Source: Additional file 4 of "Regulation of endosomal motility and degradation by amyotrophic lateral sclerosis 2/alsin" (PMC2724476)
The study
The authors culture hippocampal neurons from newborn wild-type and ALS2 knockout (ALS2-/-) mice, label early endosomes with GFP-tagged Rab5, and examine the size, movement and fate of the endosomes. Loss of alsin is linked to a juvenile motor neuron disease.

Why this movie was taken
It is one of five time-lapse conditions. Here ALS2-/- neurons were co-transfected with GFP-Rab5 and DsRed-ALS2, putting full-length alsin back; other movies show wild-type, knockout, active-Rab5 and empty-vector conditions. One greyscale panel, a narrow strip; bright spots are presumably GFP-Rab5-positive endosomes, and the DsRed signal does not appear to be shown separately. The text describes such recordings as made in dendrites. Live widefield fluorescence, 60x objective. The authors state that all movies cover 5 min (about 2 s per frame for 151 frames), although the methods also say 1 s intervals. The white line at top right is a scale bar, given as 10 µm for Additional file 1 and probably the same here.

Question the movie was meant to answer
Do the Rab5-labelled endosomes in these neurons move, and if so how many, in which directions and how fast?

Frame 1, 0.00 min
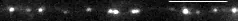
A stretch of neuronal process, probably a dendrite, carries early endosomes whose membranes hold GFP-Rab5. These compartments receive freshly internalised receptors and membrane, then sort them for recycling or degradation. GTP-bound Rab5 recruits effectors that tether endosomes and promote their fusion, and alsin acts as an exchange factor that loads Rab5 with GTP. In other work, early endosomes travel along microtubules by dynein and kinesins; because dendritic microtubules have mixed polarity, travel in either direction would not by itself identify the motor. This neuron lacks its own alsin but should have it back as DsRed-ALS2, so the recording asks whether its endosomes move, how many, which way and how fast, for comparison with knockout cells.

At the start, Rab5 is concentrated on about a dozen discrete puncta along roughly 40 µm of process, if the bar is 10 µm, with only weak signal between them. The puncta differ widely in brightness, probably reflecting differences in endosome size, Rab5 load or clustering. Two sites hold closely apposed puncta, including the pair at the close-up; these could be tethered, fusing, separating or merely overlapping below the resolution limit. One still frame cannot show motility, and the restored alsin is not visible here.

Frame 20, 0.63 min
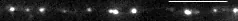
Most endosomes hold their stations over these 38 s, and none makes a long run, so local rearrangement dominates over sustained motor-driven transport. In the isolated closely apposed pair, the two Rab5 puncta draw together over roughly the first 25 s and end as one compact, round spot. This fits Rab5-dependent tethering followed by fusion, a process alsin could favour by loading Rab5 with GTP. Docking below the resolution limit, or one endosome sliding over the other, would look the same, and the bright spots look too saturated to compare signal. The other close pair stays double, so proximity alone has not led to merging there.

The large endosome under the scale bar first wavers, then shifts about 0.4 µm toward its small, dim neighbour, mostly late in the interval, and stretches that way. That is far slower than typical motor runs in other work; probably it is a tethered or briefly pulled endosome, possibly extending a tubule or contacting the neighbour.

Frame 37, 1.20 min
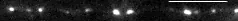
Rab5 endosomes keep consolidating locally rather than travelling far. In the close pair that had stayed double, the smaller endosome presses into the larger one, and between about 0.83 and 0.93 min the two become one compact body that stays single. Proximity there was therefore a delayed merger, not a failed one. Tethering and fusion by active Rab5 would explain it, although overlap below the resolution limit still could too.

The endosome formed from the first pair creeps about 0.7 µm toward this body at roughly 0.02 µm/s and lengthens along the process, narrowing their gap from about 3.2 to 2.3 µm. Such slow, steady movement suggests a tethered or heavily loaded endosome, perhaps pulled by weakly engaged motors, rather than a free run.

A faint endosome shifts about 0.6 µm the opposite way within 10 s, then stops, so stage drift cannot explain both movements. The large endosome under the bar holds still, its dim neighbour remaining separate.

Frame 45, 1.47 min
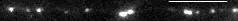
The two merged Rab5 endosomes now come into contact, and this time the larger, brighter one does the moving. It barely shifts until about 1.25 min, then stretches along the process with its leading edge advancing before the rear follows. It travels at roughly 0.1 µm/s, about 1.2 µm in all, while its partner stays nearly in place. Their centres close from about 2.3 to 1.2 µm, and by 1.43 min the bodies touch. This is clearly faster than the earlier creep, but still slower than typical motor runs in other work. Front-led stretching suggests motors, or perhaps a tether, pulling on its leading side against drag.

The endosomes still form two distinct lobes, so this is apposition, possibly Rab5-effector tethering, and not demonstrated fusion. Most other endosomes hold station or drift slightly the opposite way, so stage drift cannot account for the approach. Directed movement therefore remains restricted to a few endosomes and short distances.

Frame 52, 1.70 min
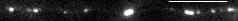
The two touching endosomes now consolidate into one compact Rab5-positive body, the third apparent merger in this group, so four original puncta have ended in one. The larger endosome's trailing end closes in quickly during the first 4 s (about 0.1 µm/s), then more slowly, while the far side of its partner stays nearly fixed. The pair shortens from about 2.6 to 1.7 µm, and the notch between lobes fades by 1.70 min. Rab5-driven tethering and fusion would explain this, with restored alsin possibly supplying active Rab5, but the saturated signal cannot exclude tight docking or overlap.

Elsewhere, two endosomes travel the opposite way. One stretches and moves about 0.5 µm toward its dim neighbour, narrowing their separation from about 1.8 to 1.1 µm without merging. Another, near the edge of the imaged segment, moves about 0.8 µm at roughly 0.06 µm/s. Weakly engaged motors or tethers could pull both. The outermost endosome on the far side stays still, so stage drift cannot explain these shifts.

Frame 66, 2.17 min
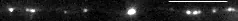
The large Rab5 endosome under the scale bar now comes apart, the first clear separation in this recording. It is already bilobed at 1.70 min; a notch deepens by 1.93 min, and by 2.10 min two puncta stand apart, their centres having gone from about 0.7 to 1.2 µm. The half nearest the dim neighbour does most of the moving, about 0.7 µm, nearly all of it after 1.97 min at roughly 0.06 µm/s, and ends against that neighbour. This could be fission, with motors pulling one half away, or two tethered endosomes letting go; nothing here shows whether membrane or cargo passed between them.

The body built from four puncta shifts about 0.5 µm, mostly by 1.87 min, rounding slightly without splitting. That persistence favours fusion or stable docking over chance overlap.

Far from these, a bright endosome creeps steadily the opposite way toward its dim partner, at about 0.02 µm/s, and now nearly touches it. Its neighbours hold still, so drift cannot explain this.

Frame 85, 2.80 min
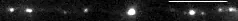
The two Rab5 endosomes that had just separated now reunite, so their split was not lasting. The lagging one jumps about 0.9 µm after its partner within 6 s (about 0.15 µm/s, the fastest movement so far), then pauses as a distinct lobe until 2.53 min. By 2.60 min the pair forms one elongated body, which rounds up by 2.70 min, its centre having swung back almost 0.9 µm by 2.80 min. An elastic tether or opposing motors could produce this chase and recoil; rounding favours fusion, though tight docking remains possible. The dim neighbour reappears alone, about 0.5 µm beyond its former place, so contact probably displaced it without lasting fusion. At the site the lagging endosome vacated, a second, very dim Rab5 punctum stays behind from 2.23 min; it may have been shed there, or simply uncovered from the glare.

The bright endosome far from these closes on its dim partner by 2.27 min, and they stay one elongated body, another apparent merger. A small endosome near the edge runs about 1 µm toward the edge endosome, decelerating from about 0.06 µm/s almost to a stop, still separate. The four-puncta body and its other neighbours hold station, so these movements are individual.

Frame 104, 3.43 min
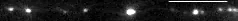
The reunited Rab5 endosome under the scale bar resumes travel toward its dim neighbour, this time as one compact body. It creeps at roughly 0.01 µm/s until 3.23 min, then speeds up to about 0.03 µm/s, covering about 0.6 µm. The dim neighbour ahead stays nearly in place, so the movement is its own, and the gap narrows from about 1.8 to 1.2 µm without contact. Staying whole while it moves is consistent with fusion or stable docking. Intermittent motor engagement or a relaxing tether could explain the late acceleration.

The four-puncta body lengthens by about 0.2 µm, mainly by 3.00 min as its rear edges backward, then holds without splitting. The far bright endosome and its dim partner remain one body without reseparating. Between these two bodies, a very faint Rab5 signal moves about 1 µm toward a small dim endosome from 2.83 to 3.17 min (roughly 0.06 µm/s), then lingers beside it as a short strand. It barely exceeds background, so whether it is a small vesicle or a tubule is a guess. At the segment's edge, the Rab5 signal resolves into two puncta about 0.8 µm apart; separation and arrival from beyond the segment are both possible. Other endosomes barely move.

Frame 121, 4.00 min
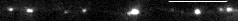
The four-puncta body now draws out a dim tail of Rab5-positive membrane as it starts to move. It creeps toward the endosome under the scale bar until 3.90 min, its trailing side thinning into a low foot. It then advances about 0.35 µm in 6 s (0.06 µm/s), and by 4.00 min a small, dim lobe trails it, about 1 µm between centres, with signal still joining the two. A motor pulling the front against a tethered rear could stretch out a tubule this way, or begin to free a docked endosome; a small endosome hidden by the body's glare could also have been uncovered.

The endosome under the bar finally reaches its dim neighbour, moving about 0.3 µm. They touch by 3.63 min, and only one round body remains from 3.73 min, so the earlier contact preceded a later apparent merger. The two puncta at the segment's edge also draw together into one by 3.90 min. Fusion or tight docking would explain both. The tiny dim punctum once left behind the endosome under the bar creeps slowly away from it, so neighbouring endosomes here do not move as a block. Other endosomes shift little.

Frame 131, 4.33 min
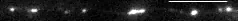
Pulling at one end now seems to stretch the four-puncta body. Its front advances about 1 µm toward the endosome under the scale bar at a fairly steady 0.05 µm/s, while its rear stays fixed. The body lengthens from about 2.1 to 3 µm, a forward lobe is distinct by 4.23 min, and the dim tail stays joined and brightens. A motor pulling against a rear tether would explain this, as would docked endosomes sliding apart.

The far bright endosome moves the same way, inchworm-like: it becomes bilobed, a front lobe extends until 4.17 min, then the rear catches up, about 0.7 µm in all. As it goes, a dim Rab5 shoulder emerges behind it by 4.33 min, at the place its dim partner held before the two joined. The simplest reading is that the partner is being left where it always was, so the two had probably docked or overlapped, although a newly drawn-out tail would look alike.

The endosome under the bar moves oppositely by about 0.6 µm, mostly within 6 s, then nearly stops and elongates. It leaves no punctum where its dim neighbour was, so that merger holds. Stationary endosomes between the moving ones rule out drift.

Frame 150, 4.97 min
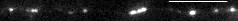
The Rab5 endosomes end the recording by parting more than merging. The edge endosome and its small neighbour leave each other at about 0.02 µm/s, roughly 0.7 µm each, doubling their separation from about 1.4 to 2.8 µm. Opposite motors, or one motor type on mixed-polarity microtubules, could drive this; drift could not. The small endosome had earlier run toward this partner, so it has reversed without merging. A dim endosome between the far bright endosome and the four-puncta body also shifts about 0.7 µm.

The dim punctum behind the far bright endosome stands clear by 4.40 min and then stays put, about 1.1 µm behind. It has the position, and after the general fading roughly the brightness, of the partner seen before contact, so that earlier merger was probably docking or overlap. The bright endosome itself is bilobed again at the end.

The four-puncta body stops advancing at about 4.40 min. Its rear then gains about 0.3 µm, and by 4.87 min a notch divides it into two still-touching lobes. This notch lies nearer the rear than the earlier front-lobe boundary, as expected if several docked or membrane-linked units make up the body, although stretched, fused membrane could also constrict.

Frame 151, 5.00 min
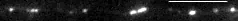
The endosomes do not measurably change position in these last 2 s, as expected for a population whose steps are mostly slower than 0.1 µm/s. The four-puncta body keeps its two Rab5-positive lobes, and the notch between them looks slightly clearer. The front lobe's outline smooths, but both differences are within frame-to-frame variation, so neither shows fission or fusion. The far bright endosome also stays bilobed, so its division is not a one-frame fluctuation.

The recording therefore ends with both bodies divided but their lobes still close together, which suits docked or membrane-linked endosomes, although fused membrane under tension remains possible. Restored alsin may support such contacts through active Rab5, but this movie alone cannot show that.

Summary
Early endosomes carry Rab5, which in its GTP-bound form recruits effectors that tether and fuse them; alsin helps load that GTP. In this process of an ALS2-/- neuron given alsin back, about thirteen Rab5 endosomes take short, slow steps and repeatedly meet. Two close pairs become single bodies by about 0.6 and 0.9 min, then touch at 1.43 min and consolidate by 1.70 min. The endosome under the scale bar splits by 2.10 min, reunites by 2.60 min and takes in its dim neighbour by 3.73 min. The far bright endosome joins its partner by about 2.3 min.

Later, bodies stretch and part. The four-puncta body lengthens to about 3 µm between 4.00 and 4.33 min and is two-lobed by 4.87 min. The far bright endosome moves off from about 4.3 min, leaving a dim punctum where its partner had been, while the edge endosomes separate. Only the merger under the bar leaves no trace of the partner. Docked or membrane-linked endosomes therefore fit at least as well as complete fusion. Motors pulling against tethers are probable, but neither is visible.

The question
Yes, they move. Of about thirteen initial puncta, ten or eleven eventually shift by at least 0.5 µm, in both directions along the process; the outermost endosome and the far dim partner stay put. Several reverse: the endosome under the bar advances about 2 µm by 4.00 min, then retreats about 0.9 µm by 5.00 min. Speeds are mostly 0.01 to 0.1 µm/s, at most about 0.15 µm/s over 6 s, with no long runs. Comparing 0.00, 1.47, 2.80, 4.00 and 5.00 min shows this.

The study's other recordings give the contrast. In knockout and empty-vector neurons, well-resolved endosomes shift no more than about 0.3 µm in 5 min. In wild type, one travels about 25 µm. The endosomes here are thus far more mobile than without alsin, but make shorter trips than that wild-type one. Active Rab5 in wild-type neurons gives nearly still endosomes, so locking Rab5 on is not enough for movement. Knockout neurons are reported to have less motile, enlarged endosomes (PMC8773251).

The answer is partial: one process per condition is seen, merging blurs counts, speeds would double if frames were 1 s apart, and soma direction is not given for this movie. Axonal Rab5 endosomes can exceed 1 µm/s and need faster imaging (PMC6385319), so quick, faint carriers could be missed.

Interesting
1. Apparent mergers are often reversible (2.10 to 2.60 min; 4.33 min; lobes at 5.00 min). Endosomes may dock, or exchange content in brief contacts, as Rab5 vesicles do with sorting endosomes by kiss-and-run (PMC9359993). Separation is clear; mechanism uncertain. Two-colour cargo mixing, photobleaching of one lobe, or super-resolution imaging could separate docking from fusion.

2. Many displacements end at another endosome, as when the first merged pair and the second meet (1.20 to 1.47 min). Tethers might draw neighbours together, or shared tracks and anchoring sites might collect them. Moderately sure of the pattern, unsure it exceeds chance. Compare tracks with randomised positions, and deplete Rab5 tethers such as EEA1, which is present in dendrites (PMC6385319).

3. Bodies move front first and stretch against a lagging rear (1.25 to 1.47 and 4.00 to 4.33 min), suggesting traction against anchorage. The stretching is clear; the forces are guesses. Acutely inhibit dynein or kinesin, depolymerise microtubules or actin, and image microtubule polarity alongside Rab5.

